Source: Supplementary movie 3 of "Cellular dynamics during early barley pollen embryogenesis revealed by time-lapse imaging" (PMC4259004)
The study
The authors follow individual immature barley pollen grains in culture, under conditions that can induce embryogenesis, to see how each responds.

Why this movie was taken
It is the example of one of several classes of pollen response. Pollen is from transgenic barley (cv. Igri background) expressing GFP with an SV40 nuclear localization signal under the maize UBIQUITIN1 promoter, so GFP (green) marks nuclei. Left: GFP fluorescence; right: the same field in DIC, acquired synchronously. Anthers were kept in mannitol at 25°C, then 4°C, for a day each; isolated pollen spent one day in SMB medium before imaging in KBP medium. Confocal stacks of 9 planes were taken every 3 min; the interval between movie frames is not stated. No clock or scale bar is visible in the two frames checked; microspores are about 30 µm across.

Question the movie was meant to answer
What happens to the nuclei, cytoplasm and overall state of this pollen grain over time in culture?

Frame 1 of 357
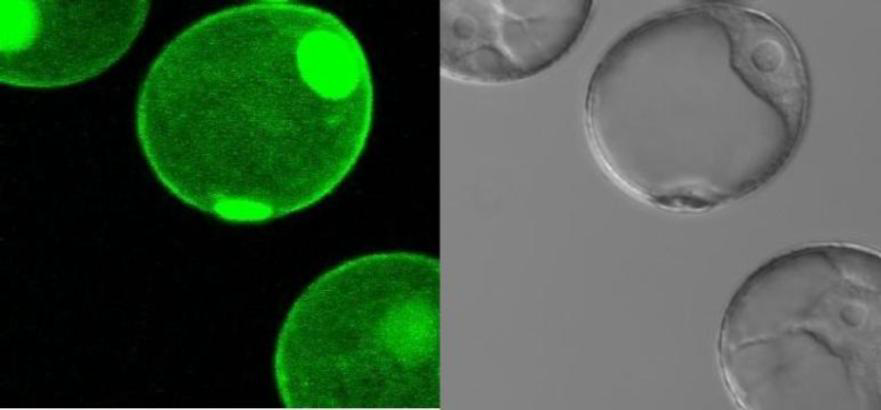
The central grain is a late microspore that still has a single nucleus, so first pollen mitosis probably lies ahead. NLS-GFP fills this large, rounded nucleus, which sits in a thick pocket of cytoplasm against the wall; DIC shows its prominent nucleolus, as expected of transcriptionally active interphase. A second bright patch, a thin lens in the wall well away from the nucleus, coincides in DIC with the germination pore. It is probably autofluorescence of the pore's thickened rim seen edge-on: other grains in this study show it as a hollow ring when the pore faces the viewer. A huge vacuole occupies most of the grain, pressing the remaining cytoplasm into a thin peripheral layer. The faint signal over the vacuole is probably cytoplasm and wall from other focal planes.

In normal barley development, the microspore divides asymmetrically into a large vegetative and a small generative cell. Mannitol starvation and cold can divert this programme: barley pollen embryogenesis begins with a symmetric division of either the microspore or the vegetative cell (PMC4493395).

The movie tests which fate follows: embryogenesis, pollen maturation, arrest or death. For now, retained nuclear GFP and an intact vacuole suggest a living grain. Neighbouring grains have cytoplasmic strands crossing their vacuoles, an organisation that this grain lacks in this plane.

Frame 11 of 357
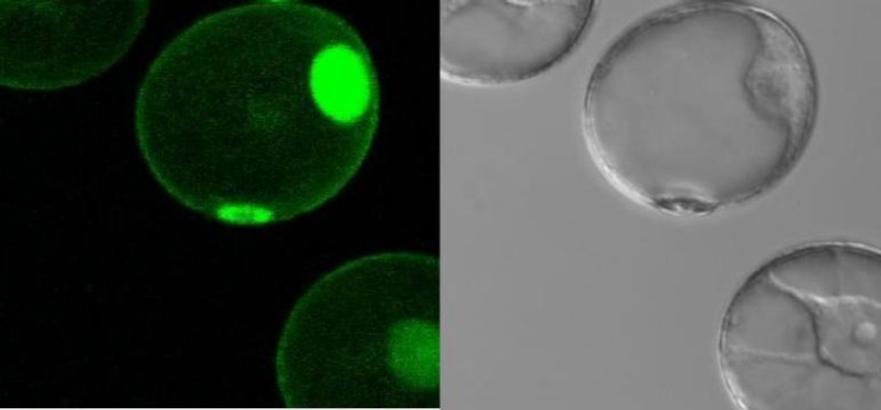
The microspore is repositioning its nucleus. After staying nearly still at first, the nucleus slides a short way along the wall toward the pore's side, turning its long axis to follow the wall. The cytoplasmic pocket moves with it and bulges into the vacuole, so the cytoplasm is being remodelled around the nucleus, probably by actin-myosin and microtubules. The nucleolus persists through most of the shift; its loss from DIC at the end probably means that it left the focal plane, because NLS-GFP stays confined to an intact nucleus, arguing against mitotic entry.

The pore's signal falls below saturation and shows a darker centre between two bright ends, as expected of a ring-shaped pore rim seen edge-on. The wall signal of this grain and of its lower neighbour fades to less than half over the same frames, while the central nucleus stays saturated. Bleaching of wall and pore autofluorescence therefore explains the decline better than any change in the cell's fate. Neighbours' cytoplasmic strands also rearrange, as expected of living, motile cytoplasm. No division or fate choice is visible yet.

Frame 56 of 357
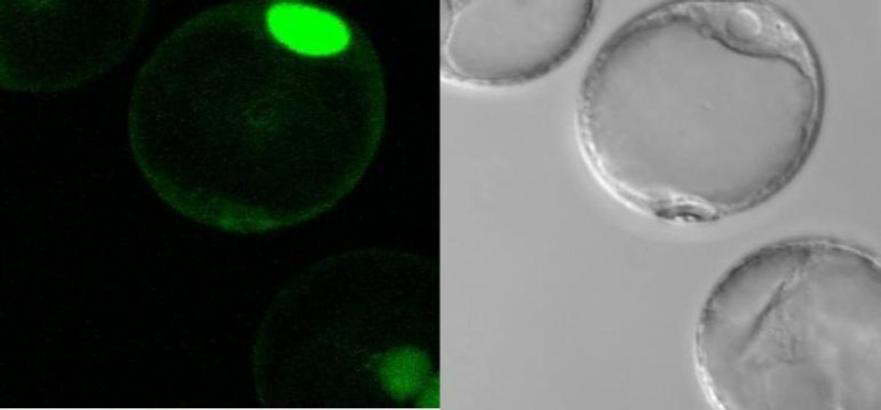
The microspore's nucleus moves back along the wall and then migrates steadily away from the pore, until the two lie on nearly opposite sides. Late uninucleate barley microspores typically carry their single nucleus against the wall (PMC5940152). It stretches along the wall as its cytoplasmic pocket flattens, consistent with cytoskeletal transport. Its nucleolus is clear again, so the earlier loss was focal and the nucleus is still in interphase.

The pore's signal keeps fading almost to the level of the surrounding rim, with no daughters and no change of place, while DIC shows the pore fixed in the wall. This supports bleaching autofluorescence, although saturation would hide modest dimming in the nucleus.

The lower neighbour shows what mitosis looks like: its nuclear GFP disperses for about 12 frames, probably as the envelope breaks down, then refills two similar-sized nuclei that later move close together. Nothing like this happens yet in the central grain. The central grain also enlarges by about 5%, probably through water uptake or growth.

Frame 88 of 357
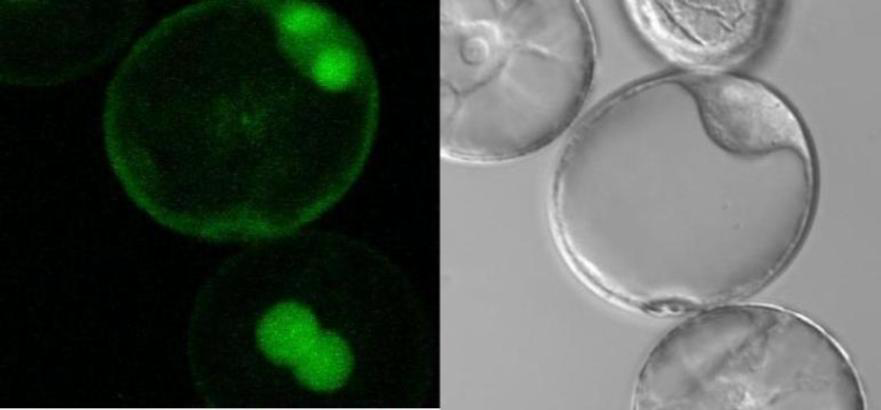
The microspore divides its nucleus, the first sign that this cell has gone through mitosis. For most of the interval the nucleus stays in interphase, packed with NLS-GFP in its cytoplasmic pocket, then rounds up slightly. From frame 83 to 84 it abruptly loses its GFP to the pocket and peripheral cytoplasm, the sign of envelope breakdown. The signal stays dispersed for about three frames. Two similar-sized nuclei then emerge side by side in the pocket, still dimmer than the parent, as expected while daughters re-import GFP. The pocket bulges farther into the vacuole, but no new wall is clear, so cytokinesis remains unproven.

Because only one nucleus was present beforehand, this is probably first pollen mitosis. Normally it gives a large vegetative and a small generative nucleus; similar daughters instead suggest a symmetric division, one of the routes by which barley embryogenesis begins (PMC4493395), though one division does not guarantee an embryo. The pore signal takes no part in it. The lower neighbour's nuclei remain closely paired but separate visibly toward the end, so fusion is not shown.

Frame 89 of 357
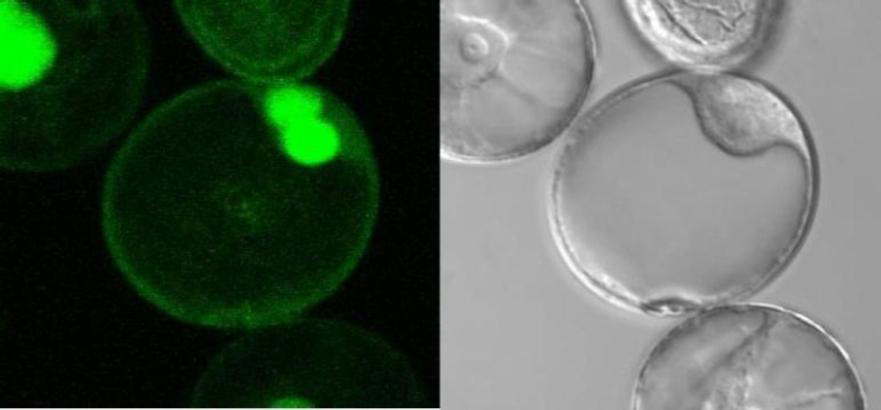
The two daughters of the microspore nucleus are re-establishing interphase. NLS-GFP now fills both to near saturation, while the cytoplasmic rim brightens only slightly. A general brightness increase may contribute, but would be expected to lift the rim as strongly, so re-import through rebuilt nuclear envelopes remains the likelier cause, supporting mitotic exit. The nuclei also look larger, as expected of decondensing nuclei, though saturation exaggerates this.

Relative to their own grain, the daughters have come together until their outlines touch, and the one farther from the grain above has shifted off the wall toward the vacuole. Cytoskeletal repositioning within one shared cytoplasm is a plausible cause. DIC shows no wall between them, and contact is not evidence of fusion.

DIC is otherwise almost unchanged, with the vacuole intact and the pore in place. The fluorescence field jumps as a whole, so a skipped interval is possible and the import rate cannot be read here; the grain's width hardly changes, so any gap was probably short.

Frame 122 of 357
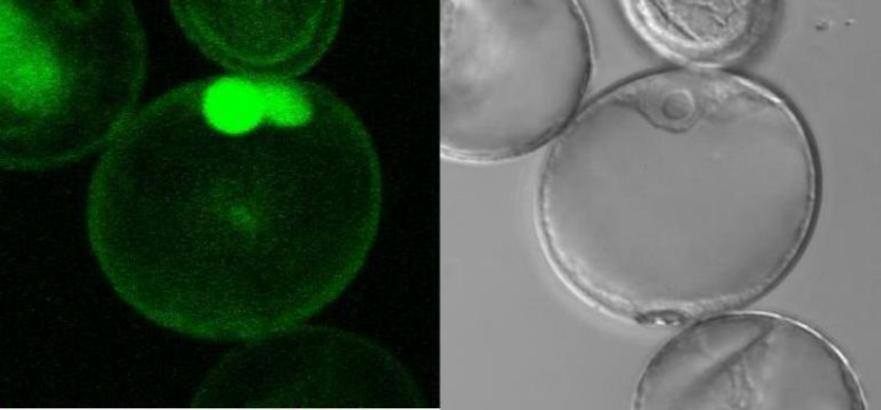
The cell is carrying both daughter nuclei along its wall, toward the grain beside it, in one remodelling pocket of cytoplasm. The pore stays in place on the far side of the grain, so this is intracellular migration, not grain rotation, probably driven by the cytoskeleton. The daughters first overlap into a single outline, then reappear as two distinct nuclei before overlapping again. The merged phase was therefore superposition, not fusion. The pocket flattens into a broader cap, and a clear nucleolus in one daughter confirms return to interphase. DIC shows no convincing wall between them, so the cell may still be a coenocyte.

One daughter now appears dimmer, perhaps because it lies deeper; weaker NLS-GFP retention is possible. The grain enlarges by about 6% around its intact vacuole, consistent with water uptake and wall expansion.

The neighbour beside it abruptly disperses nuclear GFP into its cytoplasm, probably as its nuclear envelope breaks down for mitosis, though daughters are not yet visible.

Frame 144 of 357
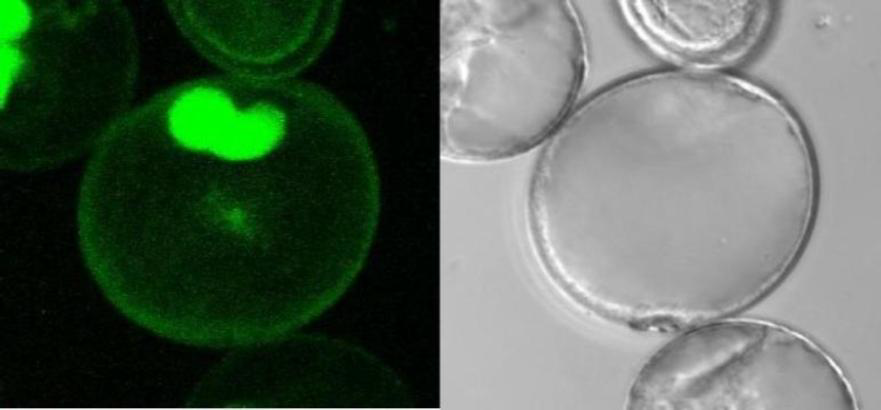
The cell keeps both daughter nuclei together and, late in this interval, carries them around its curved wall. For most of the time they jostle and overlap in the pocket opposite the pore. Then the pocket abruptly leaves the DIC plane, while the paired NLS-GFP nuclei appear farther in from the grain's edge. The pore remains in place and visible, so migration over the upper or lower surface, probably cytoskeleton-driven, fits better than grain rolling or nuclear loss. Strong nuclear GFP argues against mitotic envelope breakdown.

The dimmer daughter is now about as bright as its sister, so its earlier dimness was more likely depth than poor NLS-GFP retention. Their two-lobed outline again argues against completed fusion, and no dividing wall is evident.

The adjacent grain refills several bright nuclear lobes soon after dispersal, supporting the mitosis inferred there. The central grain keeps swelling slightly around its vacuole.

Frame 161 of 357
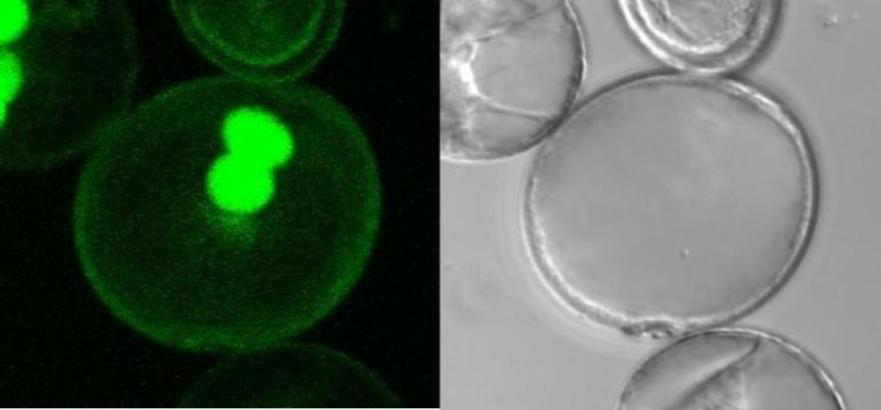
The cell is turning its two daughter nuclei as a linked pair, so that one now extends from the peripheral cytoplasm toward the middle of the grain in projection. At first they separate enough for a narrow gap to appear, confirming two nuclei rather than one lobed fusion product. They then close up again and swing from lying along the wall to pointing inward, turning mostly early before slowing. Because DIC shows only clear vacuole in its focal plane, the pair probably still lies in cytoplasm on the upper or lower face of the grain, held close by a shared cytoskeleton. No wall has appeared between them. Bright, confined NLS-GFP indicates interphase.

The faint central patch barely moves while the inner nucleus comes up against it, so it is not part of the moving pair. It has kept the same place on the grain's face since early in the movie, even when the whole field shifted, so it probably marks the curved surface where an optical plane grazes it.

The germination pore stays fixed in the wall. The left neighbour's cytoplasmic strands keep reforming and swinging across its vacuole, showing active cytoplasm.

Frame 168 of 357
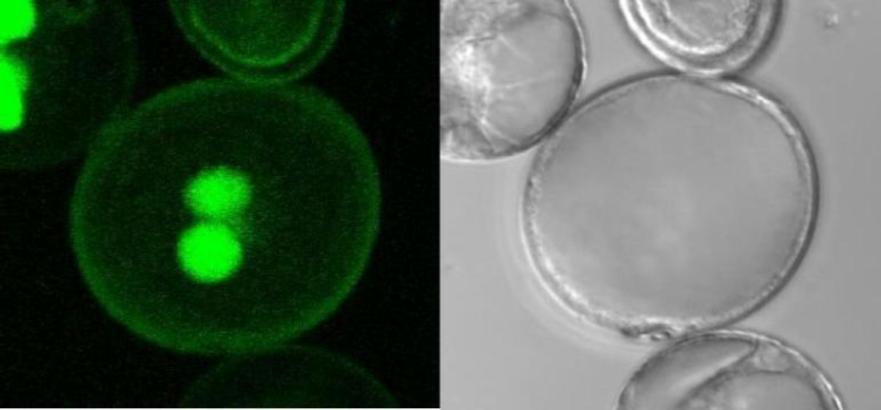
The cell carries its paired daughter nuclei across the grain's face until, in projection, both lie near its middle. The pair travels about a quarter of the grain's diameter, with the same nucleus leading, and rocks as it goes, tilting one way and then back. The pore stays fixed on the wall, so the grain is not rolling. In DIC, a blurred texture appears near the nuclei, supporting a cytoplasmic pocket on the upper or lower face, out of focus, rather than nuclei hanging free in the vacuole. Transport is probably cytoskeletal.

The daughters remain two rounded bodies with a narrow cleft, neither fused nor clearly walled apart. The trailing one looks somewhat dimmer at the end, more likely from depth than GFP leakage, since no burst of cytoplasmic GFP accompanies it. The faint central patch stays roughly in place as the nuclei slide past it, consistent with a feature of the grain's surface rather than of the moving cytoplasm. There is no sign yet of another mitosis.

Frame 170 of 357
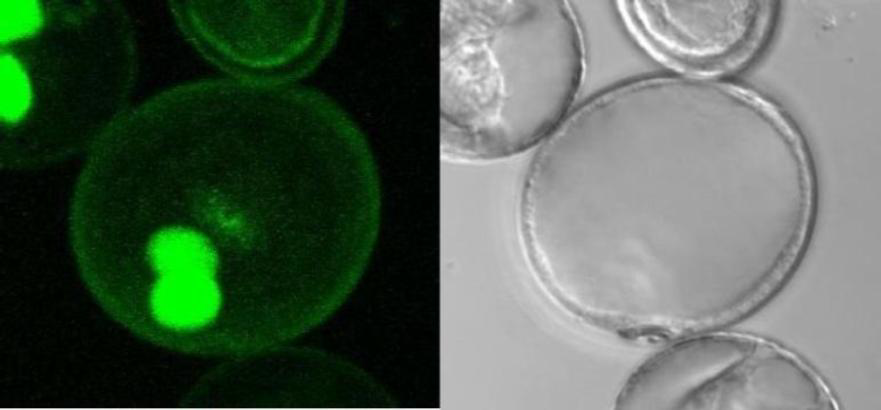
The cell is now carrying its paired nuclei away from the middle of the grain's face and down toward the wall near the pore. The pair covers about a fifth of the grain's diameter in only two frames, faster per frame than before, with the same nucleus leading. Such directed, rapid travel suits cytoskeletal transport, and the blurred DIC texture moves with the nuclei as their cytoplasmic pocket should.

The trailing nucleus dims as it crosses the middle, then recovers fully as it nears the edge. This supports depth as the cause: the curved face is farthest from focus at its centre. Neither nucleus disperses GFP, so both remain in interphase. Their outlines now overlap, but a waist persists, so fusion is not shown.

The faint central patch reappears once the pair has passed, confirming that it is separate and fixed to the grain's face. In the left neighbour, thin vacuolar strands retract into a denser cytoplasmic mass.

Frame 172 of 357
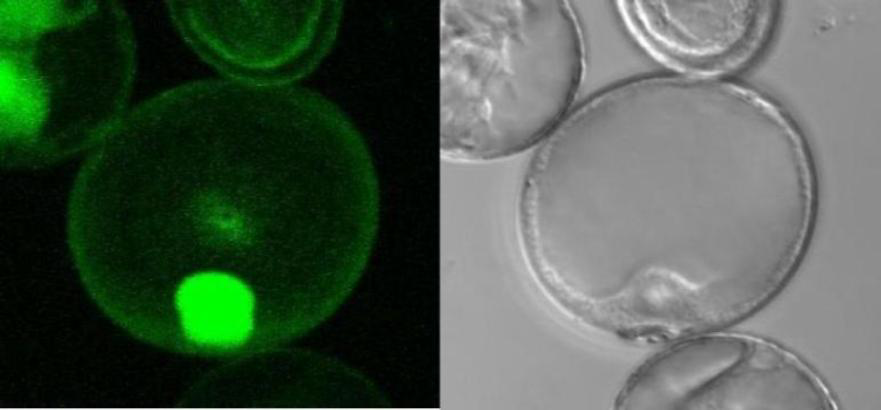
The cell brings its paired nuclei to the wall beside the germination pore, and their cytoplasm travels with them. As the pair nears the edge, the blurred DIC texture sharpens into a mound bulging into the vacuole, strong support for the nuclei having crossed the grain's face in surface cytoplasm. A rounded body with a bright centre inside the mound may be a nucleus with its nucleolus.

The nuclei's joint outline shortens and its waist almost disappears. Tilting of the pair as it rounds the curved face, so that one nucleus overlies the other, explains this more simply than fusion. NLS-GFP stays confined, so they remain in interphase.

The pore stays within the wall line, outside the arriving cytoplasm, so the nuclei have moved to it rather than the grain having turned.

In the left neighbour, nuclear GFP spreads into the cytoplasm while the dense mass becomes coarser and rearranges, probably the start of another mitosis, although loss of nuclear integrity is not excluded.

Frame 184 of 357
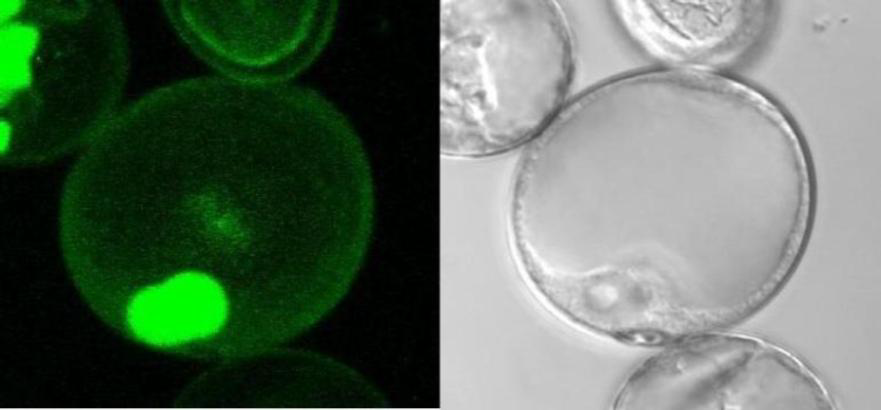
The cell is sliding its paired nuclei along the wall past the pore, first slightly to one side and then back to the other, probably by cytoskeletal pulling on their shared cytoplasm. The outline opens from nearly one body into two clear lobes, then closes partly as the pair tilts, so the earlier loss of the waist was overlap, not fusion. DIC brings first one daughter and then the other into focus, each with a conspicuous nucleolus; with NLS-GFP confined, both appear to be in active interphase. No wall is evident between them.

The pore stays in the wall line while the cytoplasm travels past it. The faint central patch remains in place on the grain's face.

In the left neighbour, dispersed GFP rapidly gathers back into several discrete nuclei, supporting mitosis rather than lost nuclear integrity.

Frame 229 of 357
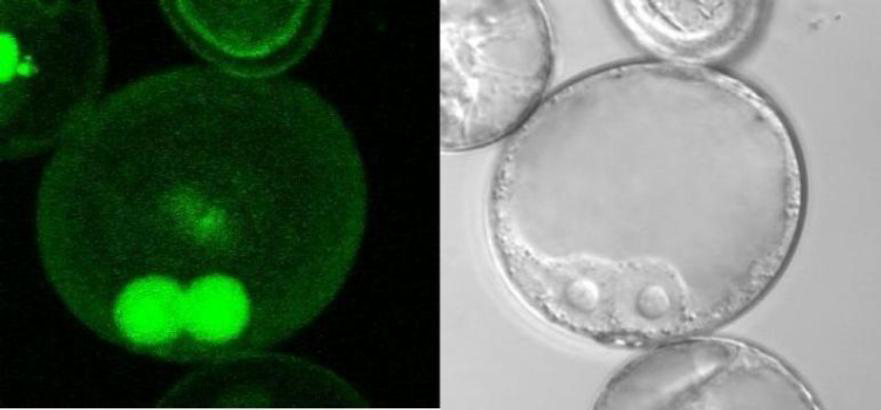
The cell now parks its two daughter nuclei side by side in a broad cytoplasmic mound near the pore. The pair first rocks until one nucleus almost covers the other, then swings back along the wall and opens into two nearly equal spheres. After that they move little, so the earlier long-range transport has largely given way to positioning, probably by a shared cytoskeletal array. Separate rounded nuclei, each with a prominent nucleolus, rule out fusion so far, and confined NLS-GFP indicates interphase.

As soon as both nuclei lie in the DIC plane, from about frame 200, a thin, smooth line separates them, running from the notch between two domes of cytoplasm down toward the wall beside the pore. It returns whenever focus allows and later becomes lined with granules. It probably marks two cell domains, bounded by paired membranes or a delicate new wall; without a membrane or wall marker, cytokinesis is likely but unproven.

The grain widens by about 5% around its vacuole while its peripheral cytoplasm becomes more granular, consistent with water uptake and organelle build-up or redistribution.

In the left neighbour, a small irregular GFP body intermittently appears beside the large nuclei, perhaps a nuclear fragment or a minor nucleus.

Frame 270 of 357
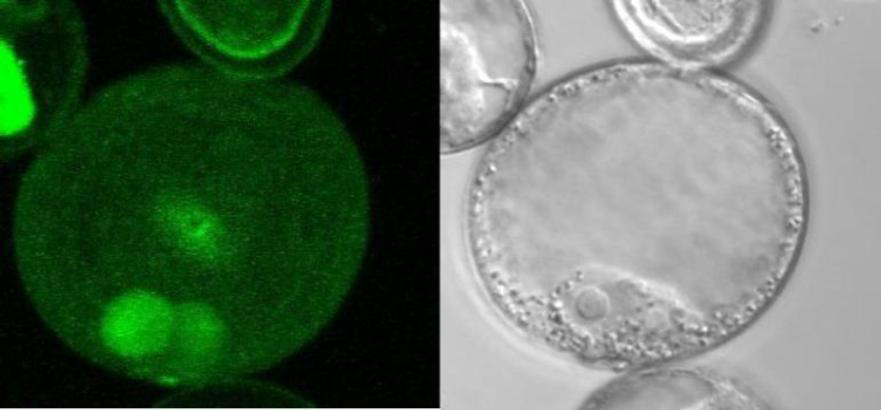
The grain swells around its two daughter nuclei while their hold on NLS-GFP weakens. Both dim gradually as the grain's diffuse signal rises; the left neighbour stays bright, arguing against general bleaching. Impaired import or retention, perhaps through stress, is plausible, though the final extra dimness of one daughter may be depth.

The line between the nuclei fills with granules and stays recognisable in many frames until about frame 248, then is lost among coarse granules. The nuclei then pivot until they share one outline, and separate again. This is superposition, not fusion. Such mobility argues against a rigid wall anchored between them, but two thinly bounded cells could turn together, so cytokinesis remains unproven.

The grain widens by about 8%, probably by water uptake, while its peripheral cytoplasm fills with coarse granules, possibly starch, lipid bodies or stress-induced vesicles. Growth continues, but without another mitosis here, so embryogenesis looks less assured.

The left neighbour disperses and regathers nuclear GFP, consistent with another mitosis. The faint central patch now surrounds a dark spot, still at the same place on the grain's face, as a curved surface cut by successive optical planes might do.

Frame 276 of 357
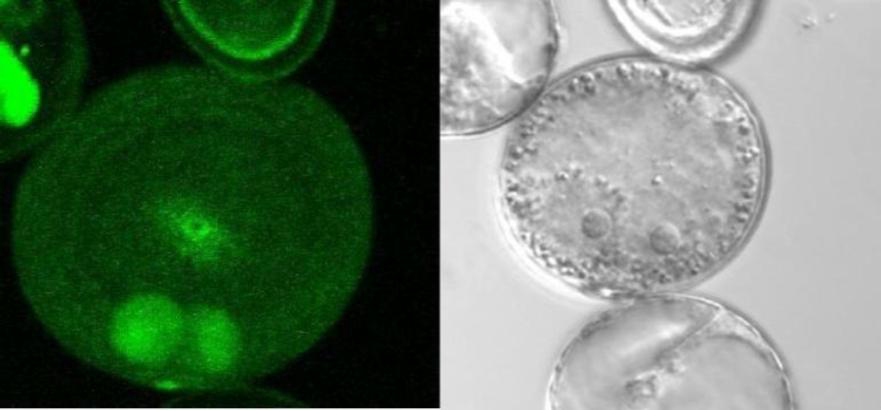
The cell abruptly loses turgor, and the grain collapses. For most of the interval it stays fully swollen, its two NLS-GFP nuclei rocking beside each other in the granular mound. Then, within one frame, DIC shows it shrink by about a fifth in width, implying loss of roughly half its volume, while neighbouring grains keep their size and crowd closer. The smooth, round outline suggests that a stretched wall recoiled as vacuolar fluid escaped, probably through a membrane or pore rupture, though no breach or expelled cytoplasm is visible.

The large clear vacuole gives way to hazy, granular contents, and both nucleoli stand out sharply. Vacuole rupture and cell death are likely, but death is not yet proven. GFP still shows the swollen grain with confined nuclei, so that image probably precedes the collapse and cannot show whether the nuclei survived it.

The earlier enlargement now looks more like osmotic overswelling than healthy growth.

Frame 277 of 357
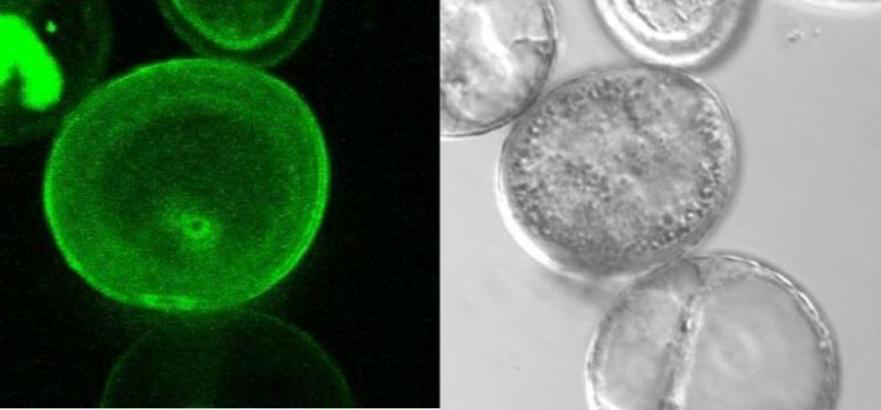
Both daughter nuclei have lost their NLS-GFP, so the collapse now reads as probable cell death. GFP shows the shrunken grain for the first time: neither nucleus remains visible, while diffuse signal rises around the periphery and sharpens along the wall. If this image matches the previous DIC frame, as the one-step lag suggests, both nuclei still stood out in DIC while their GFP had already escaped. Nuclear envelope failure, releasing GFP into the remaining cytoplasm, is the likely cause, although concentration of the cytoplasm and wall autofluorescence could add to the rim. Mitosis also disperses NLS-GFP, but the sudden volume loss makes it a poor explanation. The left neighbour's nuclei stay bright, so this is not a general signal loss.

A faint haze now lies outside the grain on the pore side and is much weaker elsewhere around it, suggesting that fluid carrying GFP has leaked there, although glare from the brighter wall could contribute.

In DIC the grain contracts by about another tenth, its contents turn uniformly granular and both nucleoli disappear, although focus may contribute.

The ringed central patch stays where it was while the grain shrinks around it, perhaps marking where the surface rests on the dish.

The shifted lower neighbour shows a granular partition, either a cytoplasmic sheet or a wall.

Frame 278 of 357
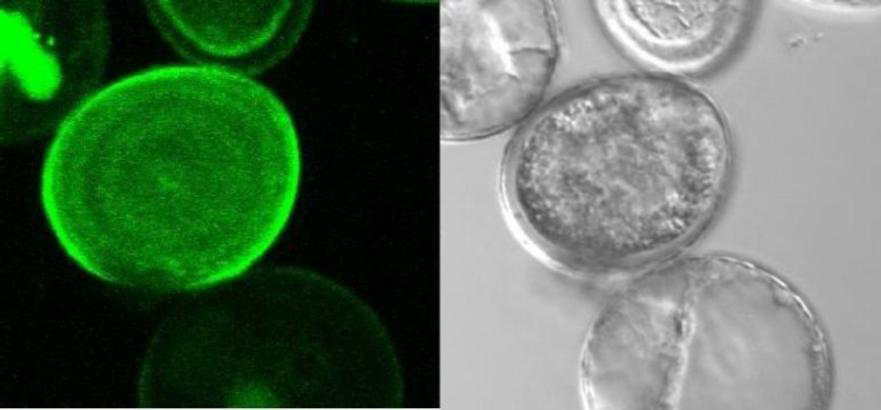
The dead or dying protoplast is now shrinking away from its own wall. In DIC the wall barely changes size, but the granular contents darken, condense and pull inward, leaving a clear gap around much of the grain. The elastic recoil of the whole grain has thus given way to retraction of the cell body inside a rigid shell, as expected when a cell that has lost its vacuolar fluid condenses. Osmotic plasmolysis could look similar, but intact neighbours and the lost nuclei favour death.

NLS-GFP, apparently one frame behind DIC, now shows the grain's further contraction by about a tenth. Diffuse signal evens out across the interior and brightens along the wall, and no nucleus re-forms, unlike the neighbours' recoveries after mitosis. The rim is interrupted near the pore, and the haze outside it has shrunk to a faint plume there, which makes the pore the likeliest leak site.

The ringed patch gives way to a faint, displaced fleck as the surface contracts. The left neighbour keeps bright nuclear GFP.

